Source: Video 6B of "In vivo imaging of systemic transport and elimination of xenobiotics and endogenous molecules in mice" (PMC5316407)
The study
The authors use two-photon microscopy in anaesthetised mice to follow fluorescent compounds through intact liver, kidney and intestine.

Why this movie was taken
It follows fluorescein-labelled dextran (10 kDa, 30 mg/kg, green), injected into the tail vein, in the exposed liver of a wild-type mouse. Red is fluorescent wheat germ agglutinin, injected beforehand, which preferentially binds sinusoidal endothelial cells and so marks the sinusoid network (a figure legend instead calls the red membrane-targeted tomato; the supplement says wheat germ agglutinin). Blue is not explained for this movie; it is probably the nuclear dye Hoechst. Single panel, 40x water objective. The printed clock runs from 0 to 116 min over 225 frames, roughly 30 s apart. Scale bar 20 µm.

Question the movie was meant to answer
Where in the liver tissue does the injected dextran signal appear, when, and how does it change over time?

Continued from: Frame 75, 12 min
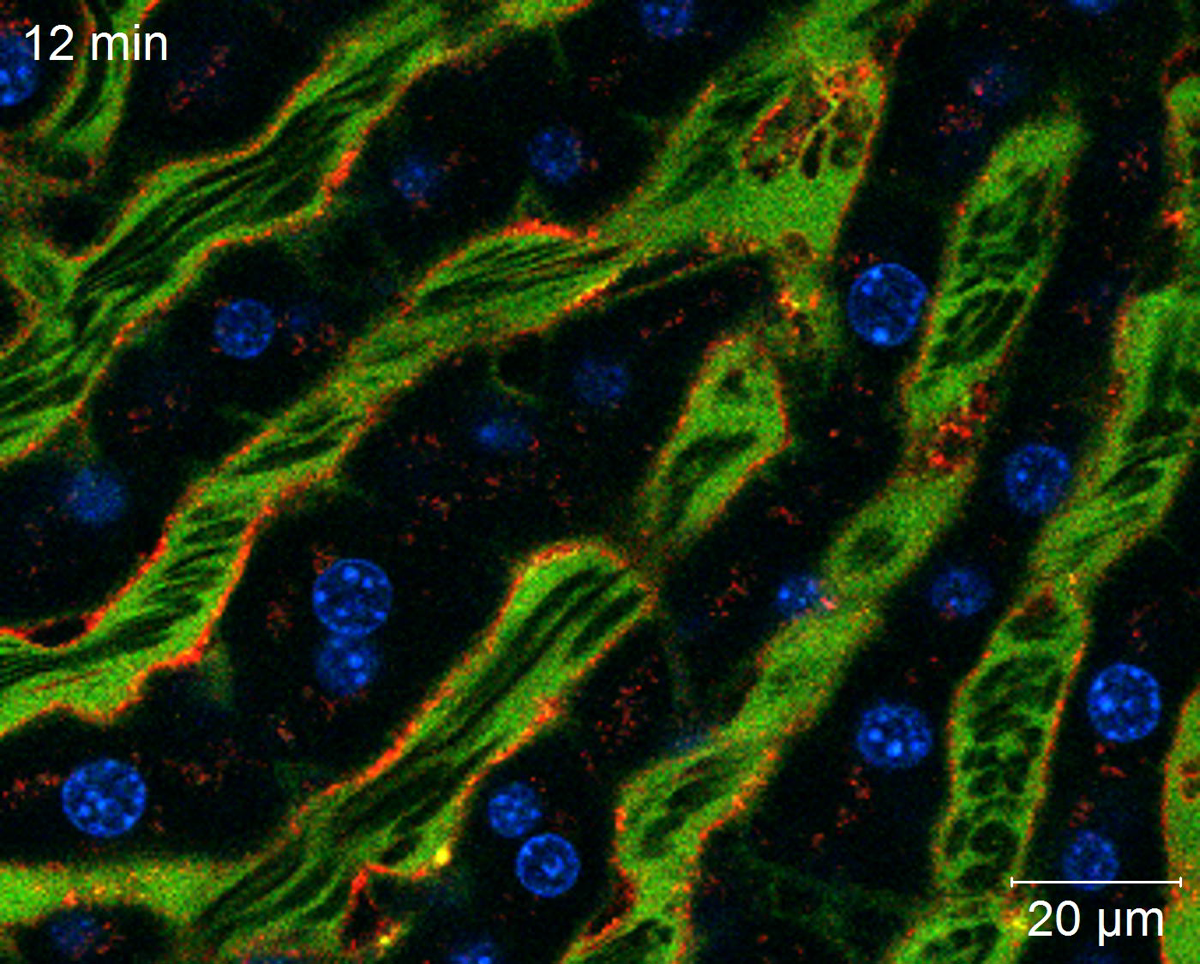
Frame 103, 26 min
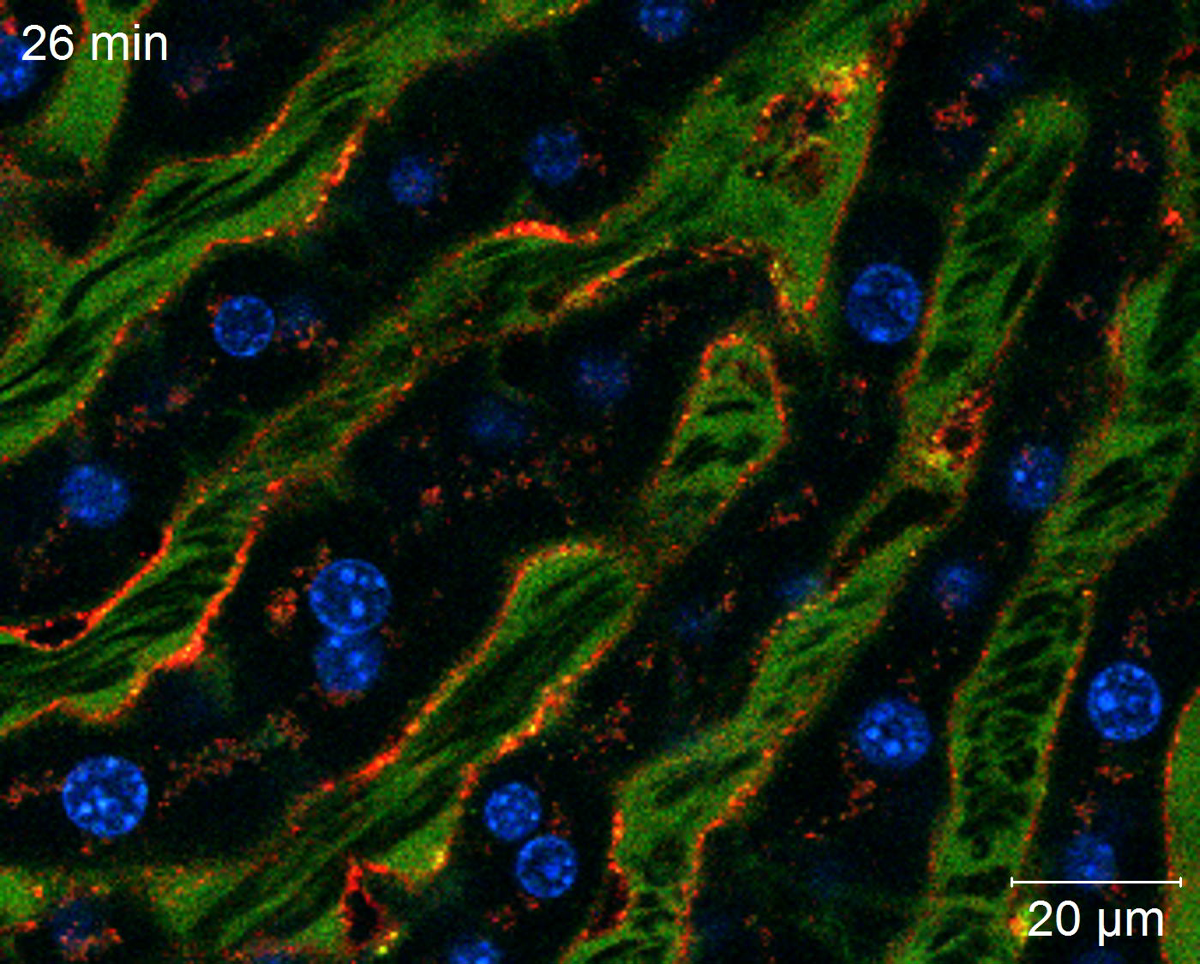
Plasma dextran keeps falling: the brighter plasma drops by about another third between 12 and 26 min, including the cell-poor plasma in the wide junction. Lectin and nuclei stay bright, which argues against a general loss of signal. Renal filtration is the likely main route; the kidney is not in view here, but in what is probably the study's own kidney movie of this dextran, signal reaches the filtrate space around the glomeruli within a minute. Blood-cell shadows keep changing, so perfusion continues.

As plasma dims, spots bright for both lectin and dextran become more distinct. They appear beside the fixed, probable Kupffer cell from about 19–21 min, and strengthen along the upper edge of the lectin-rimmed junction cell and as fine puncta on sinusoid walls. The wall spot I singled out at 12 min is still about twice as bright as plasma at 26 min. Simple overlap with plasma would weaken in step with it, so this favours endocytosis by Kupffer and endothelial cells.

Hepatocytes are changing too. Their granules become more numerous and brighter in the lectin channel and, from about 16 min, slightly brighter in the dextran channel at matched lectin brightness. Lysosomes receiving lectin and a little dextran would explain this, but rising autofluorescence could as well. A faint dextran-channel streak also appears at the end of a granule row between hepatocytes, at about 19–23 min. The early intercellular threads have dimmed, as expected if those recesses equilibrate with plasma, though focus contributes.

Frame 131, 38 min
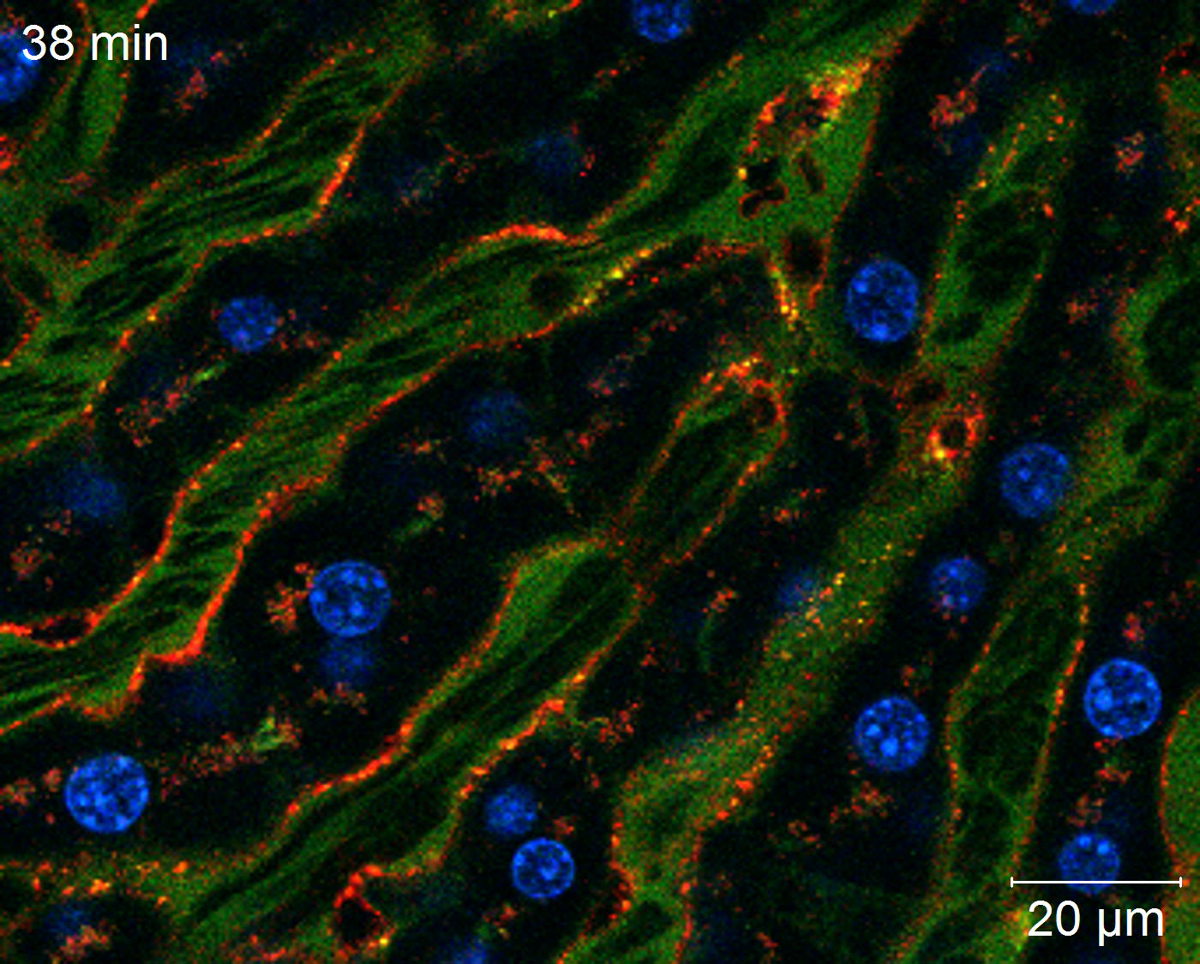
Dextran-channel signal is now building up in a new place: short, narrow segments between hepatocytes, probably bile canaliculi. The clearest lies at the end of a granule row below the stacked nuclei; it is faint at 26 min, sharper by about 28-31 min, and by 38 min as bright as the brightest plasma or brighter. Similar segments emerge elsewhere. They lack lectin-lined walls and stand out as plasma dims further, unlike the early threads that tracked plasma. Hepatocyte lysosomes typically cluster beside canaliculi, which fits the granules' position. Dextran could arrive by fluid-phase transcytosis or leakage through tight junctions, but dextran-loaded pericanalicular lysosomes or secreted free fluorescein remain possible. Focus drift also affects how much of each segment shows.

Endothelial and probable Kupffer cells meanwhile show more distinct lectin-and-dextran puncta, notably along the junction's outlet and beside the ring-shaped Kupffer cell, strengthening the case for endocytosis. Hepatocyte granules keep multiplying and brightening in both channels. Plasma clearance has slowed. Larger blood-cell shadows in the right-hand sinusoids suggest crowding and sluggish flow, exaggerating their dimming.

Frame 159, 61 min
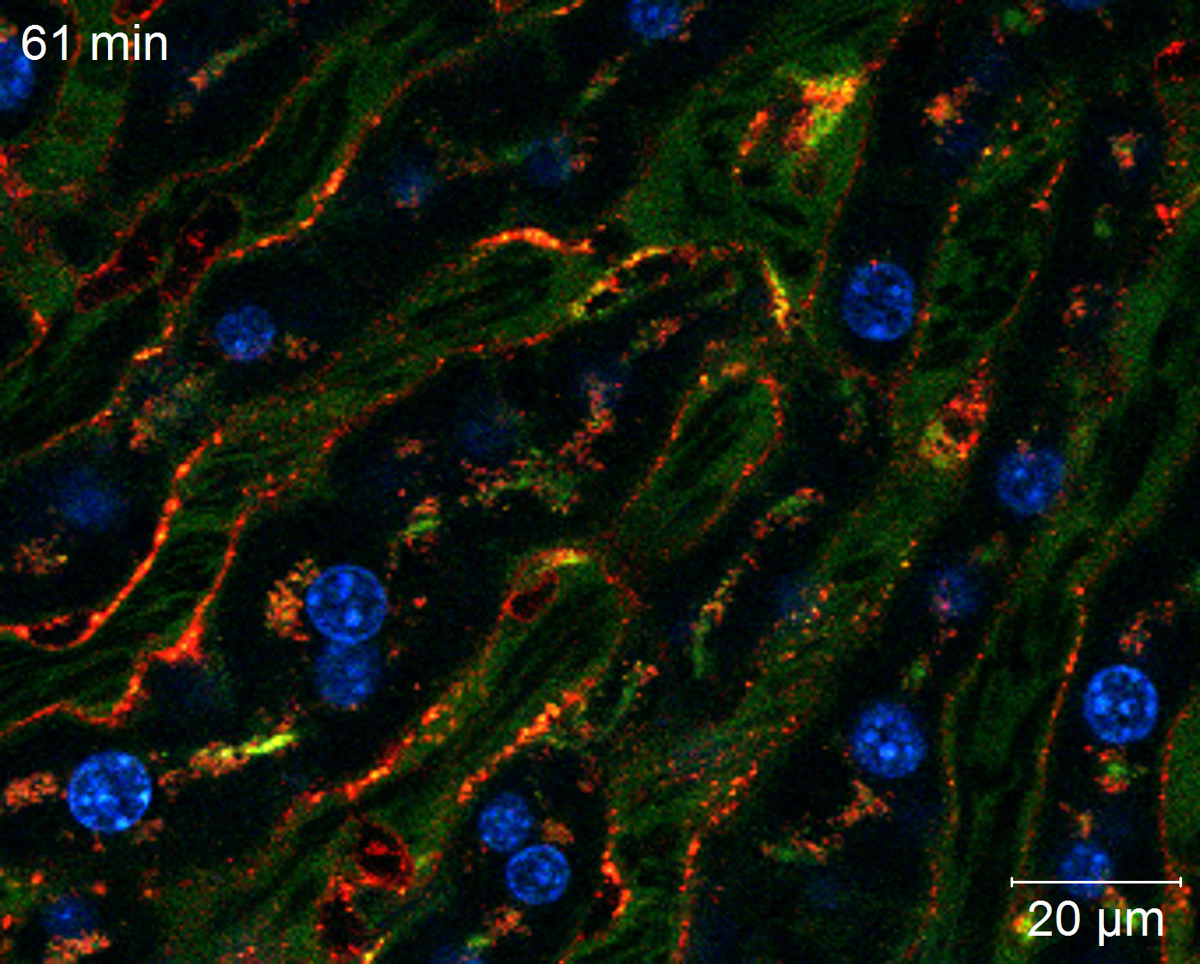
Dextran-channel signal keeps growing between hepatocytes while plasma continues to lose it. The segment ending the granule row brightens strongly by 41–49 min, lengthens unevenly and now outshines plasma several-fold. A second one, above the stacked nuclei, emerges by 51–58 min, and others grow clearer. Leakage equilibrating with current plasma would not exceed it, so transcytosis or lysosomal discharge gains support. Plasma dextran itself shows up in the lectin channel at about half its strength, and the new segment has that same ratio, so it needs no lectin. The granule-row segment emits relatively more, so loaded pericanalicular lysosomes beside the lumen may contribute there.

Hepatocyte granules, including those beside the upper stacked nucleus, keep gaining dextran-channel signal, though their lectin-channel signal and number grow more. That nucleus stays sharp and plasma dims, so neither focus nor higher gain explains this well. Slow endocytosis delivering lectin and some dextran to lysosomes is likely, though rising autofluorescence is possible.

The junction's probable Kupffer cell and endothelium along its outlet retain bright lectin-and-dextran signal as plasma falls, consistent with endocytosed cargo. Lectin-positive rounded bodies newly visible in several sinusoids may be leukocytes, but focus drift prevents calling this recruitment.

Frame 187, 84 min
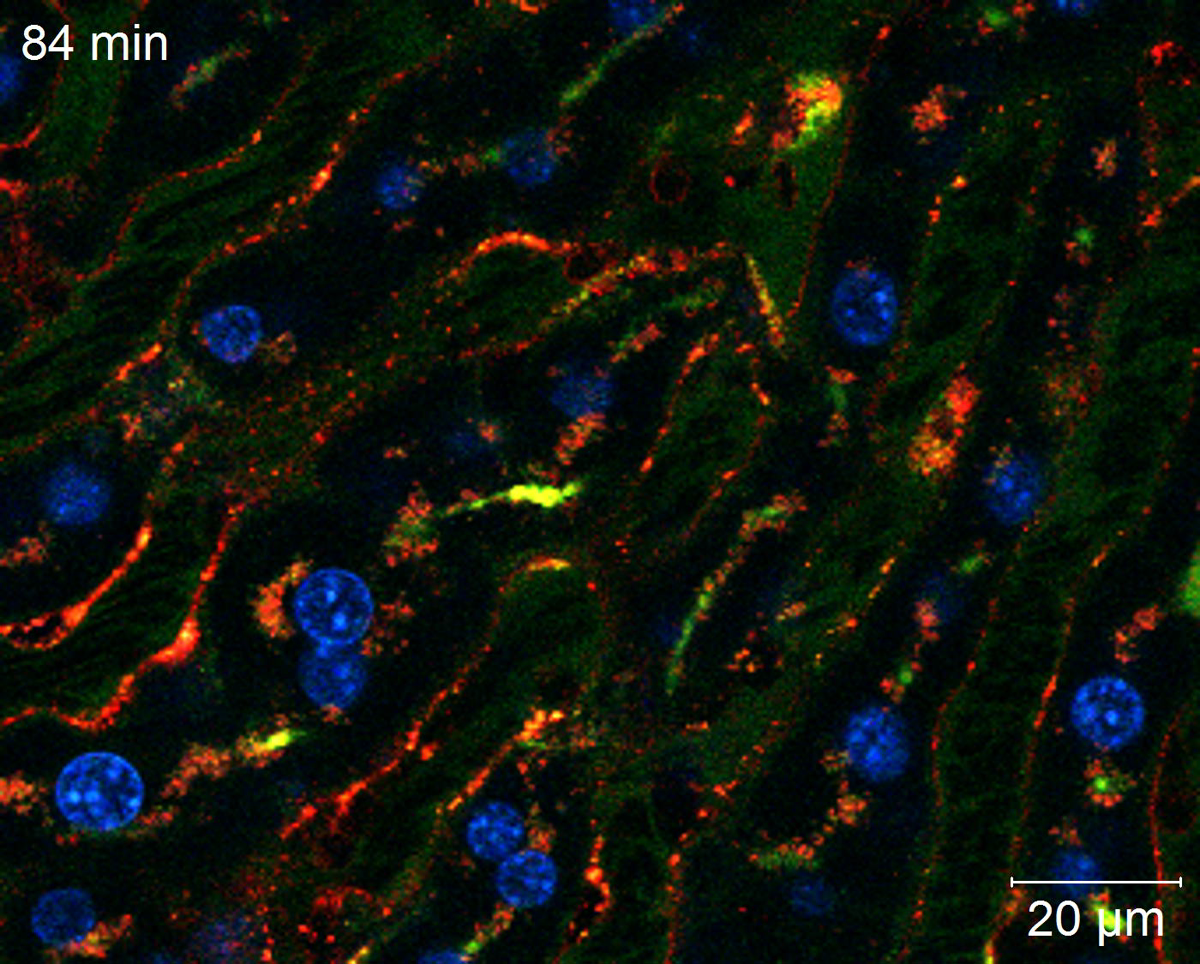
Hepatocytes are probably still delivering dextran, or fluorescein released from it, into bile. The segment between hepatocytes above the stacked nuclei, already clear by 64 min, brightens steadily through 71 min and is among the strongest signals present by 84 min, close to the display limit. It stays bright through changes of focus, including around 77 min when nearby nuclei look much as they did at 65 min, so a real gain is likely. Other thin, branching segments sharpen too, and a wider view of the same recording shows smooth, forked threads running along the hepatocyte plates, as canaliculi do and clustered lysosomes would not. The granule-row segment fluctuates and shortens, probably with focus. Until it nears saturation, the segment above the nuclei appears in the lectin channel only about as strongly as plasma dextran did, so spectral overlap explains most of that signal and lectin in bile is not needed.

Plasma keeps dimming, though the last step partly reflects focus, since some endothelial walls fade too. Probable Kupffer cells retain lectin-and-dextran signal, as expected of stored cargo.

Hepatocyte granules no longer gain dextran-channel signal, although lectin-channel granules still multiply. Their uptake has either levelled off or been balanced by release; autofluorescence still cannot be excluded. The lectin-positive rounded bodies come and go, which does not support lasting leukocyte recruitment.

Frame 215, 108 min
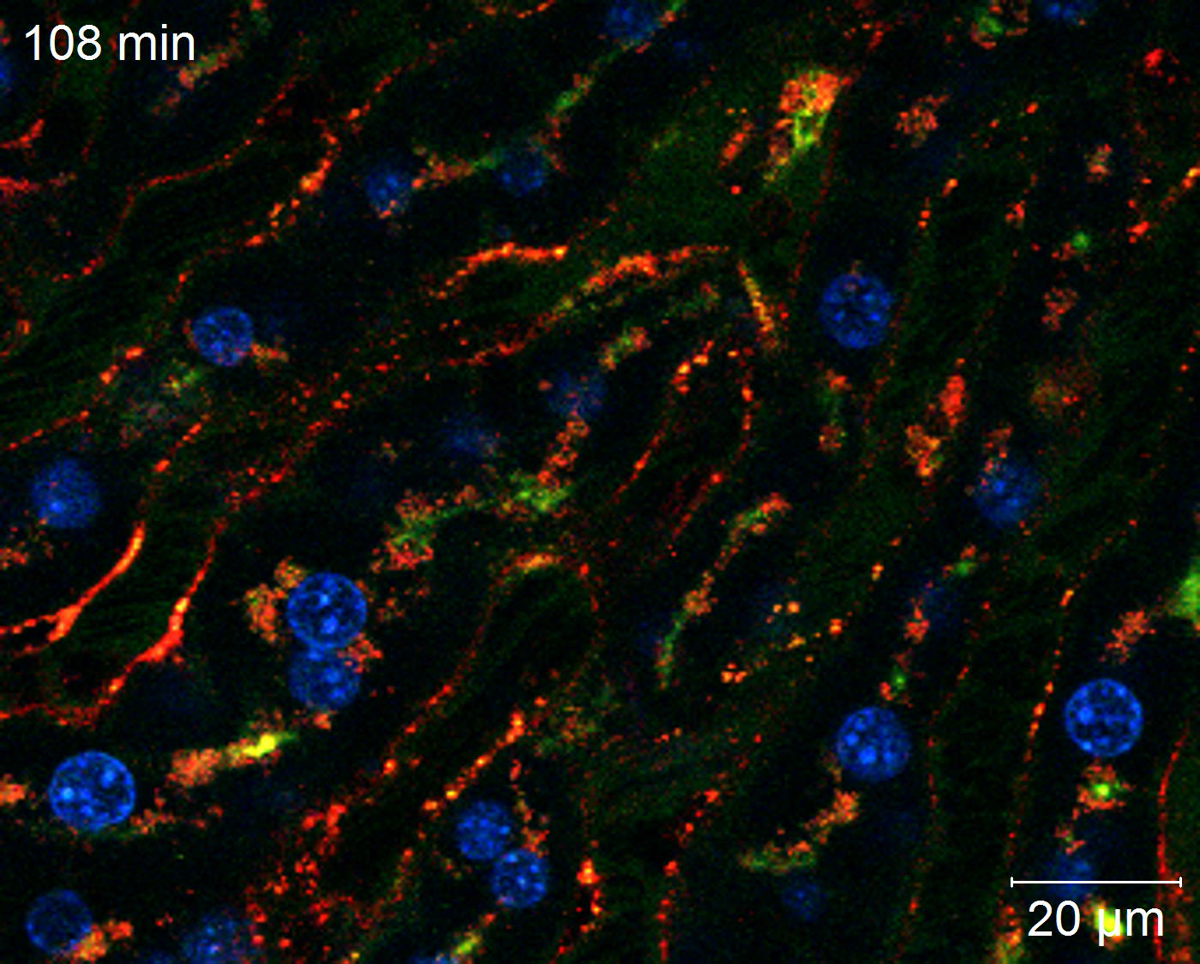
Plasma is now nearly emptied of dextran: the sinusoids dim further by 108 min while lectin and nuclei stay bright, leaving only faint signal in the wide junction. What remains is mainly in cells and at hepatocyte borders. The junction's probable Kupffer cell keeps lectin and a dextran-bright meshwork around dark holes, as expected of slowly degraded, endocytosed cargo.

The segment above the stacked nuclei stays near the display limit until about 99 min, then weakens, and by 108 min has lost more than a third of its signal and looks more granular. It also dims in frames where the stacked nuclei look much as they did while it was bright, so focus alone is unlikely. Bile flow may have carried label away, or the contents shifted. The change is local: the granule-row segment stays bright, and so do canaliculus-like threads elsewhere in a wider view of the same recording.

A brief depth shift at 92 min reveals granules running from the upper nucleus toward the granule-row segment, and a forked segment elsewhere. Both support canaliculi flanked by hepatocyte lysosomes, though loaded lysosomes and luminal dextran remain hard to separate.

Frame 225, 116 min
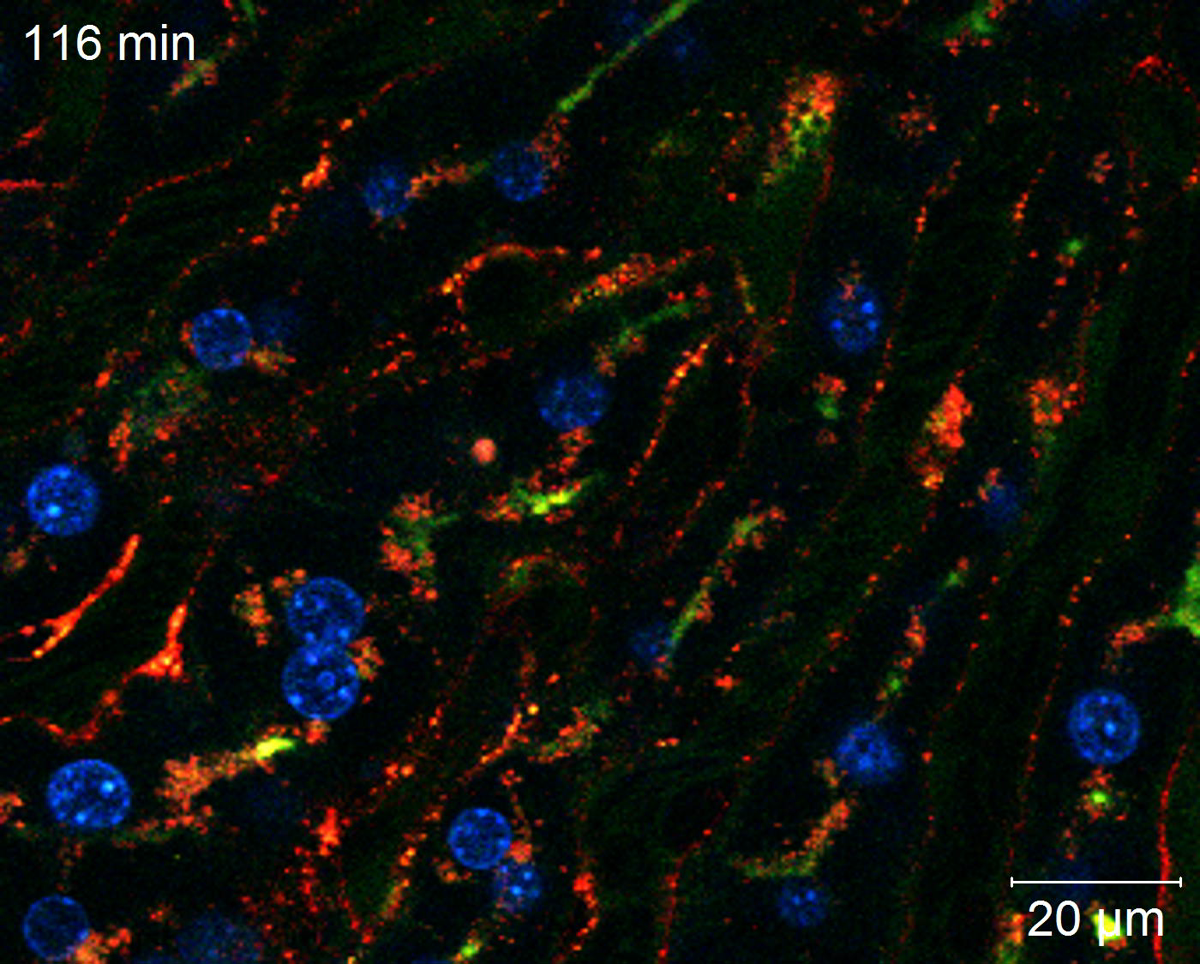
Dextran distribution shows no sustained change over the last eight minutes: plasma is nearly cleared, and the remaining label sits mainly in probable Kupffer cells, endothelial puncta, hepatocyte granules and narrow segments between hepatocytes. Faint, changing blood-cell streaks show that the sinusoids are still perfused.

The segment above the stacked nuclei brightens within about a minute, weakens near 114 min and recovers by 116 min, in step with the lower stacked nucleus coming in and out of focus, so focus accounts for these swings. Even at its best, however, it stays about a fifth below its brightness at 84–99 min with that nucleus equally sharp. Focus therefore explains part of the dimming at 108 min but probably not all of it, and some loss or redistribution of label in this segment remains likely.

The same depth shifts reveal a long, smooth thread between hepatocytes, strong in the dextran channel with little lectin-channel signal, ending near granules beside a nucleus. A continuous canalicular lumen fits this better than clustered lysosomes, and a wider view of the same recording shows more such threads, smooth and forked, supporting slow passage of dextran, or fluorescein released from it, into bile. The movie cannot tell which, nor whether it crosses hepatocytes or leaks between them.

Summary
Liver sinusoids bring plasma within reach of hepatocytes through a fenestrated endothelium. Dextran filled this network abruptly at about 1 min and also entered short extravascular threads, probably perisinusoidal recesses equilibrating with plasma, while hepatocyte interiors stayed dark. Plasma signal peaked at 3–4 min, was about a quarter lower by 9 min and 40% lower by 12 min, then fell more slowly until plasma was nearly empty at 108–116 min. The apparent loss at 8 min was a focus jump. Clearance is probably mainly renal: the kidney is out of view, but what is probably the study's kidney movie of this dextran shows it being filtered within a minute.

As plasma dimmed, lectin-and-dextran puncta became distinct in endothelium and probable Kupffer cells, the first by 9–12 min, consistent with endocytosis. From about 16 min hepatocyte granules multiplied and brightened, mostly in the lectin channel and modestly in the dextran channel, levelling off in the latter by about 61 min. From 19–26 min, narrow segments between hepatocytes, probably bile canaliculi, gained dextran-channel signal; they later outshone plasma several-fold and persisted to the end. Shifting blood-cell shadows showed continued perfusion, although flow was uneven.

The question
The movie answers this partly. It is clear about plasma: no detectable dextran at 0 min, full sinusoids at 4 min, visible decline by 12 min, dim sinusoids at 38 min and nearly cleared ones at 116 min. Early extravascular signal (4 min) without hepatocyte filling is also clear, though its assignment to perisinusoidal recesses is inferred. Later signal in sinusoidal cells and between hepatocytes (38 and 116 min) is visible. Canaliculi are well supported, because a wider view of the same recording shows smooth, forked threads along the hepatocyte plates; Kupffer cells and lysosomes are identified only by shape and position. The movie cannot establish the route into bile, whether the fluorescein is still attached to dextran, or exact rates, because focus drifts, early display is near saturation and brightness is not calibrated.

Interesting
1. The lectin seems to redistribute. Endothelial walls that are nearly continuous at 0 min are beaded by 38 min and broken by 116 min, while lectin-channel granules in hepatocytes multiply from about 12–16 min. Endothelium may internalise lectin and some may reach hepatocytes. I am moderately sure of the first, unsure of the second, since focus, bleaching and autofluorescence contribute. Test: image lectin alone and unlabelled liver, with spectral detection and lysosomal markers.

2. Late intercellular segments outshine plasma, so passive equilibration with current plasma does not explain them. One brightens steadily from 51 to 84 min, then loses signal locally after about 99 min. Label could be concentrated in bile, retained from earlier or partly held in lysosomes. I am sure of the contrast, unsure of its cause. Test: add a canalicular marker, analyse bile for intact dextran, and compare free fluorescein and larger dextrans.

3. The junction's lectin-rimmed cell stays while blood cells pass and later holds a dextran-bright meshwork. It may be a Kupffer cell storing cargo; I am moderately sure. Test: F4/80 or CLEC4F labelling and Kupffer-cell depletion.

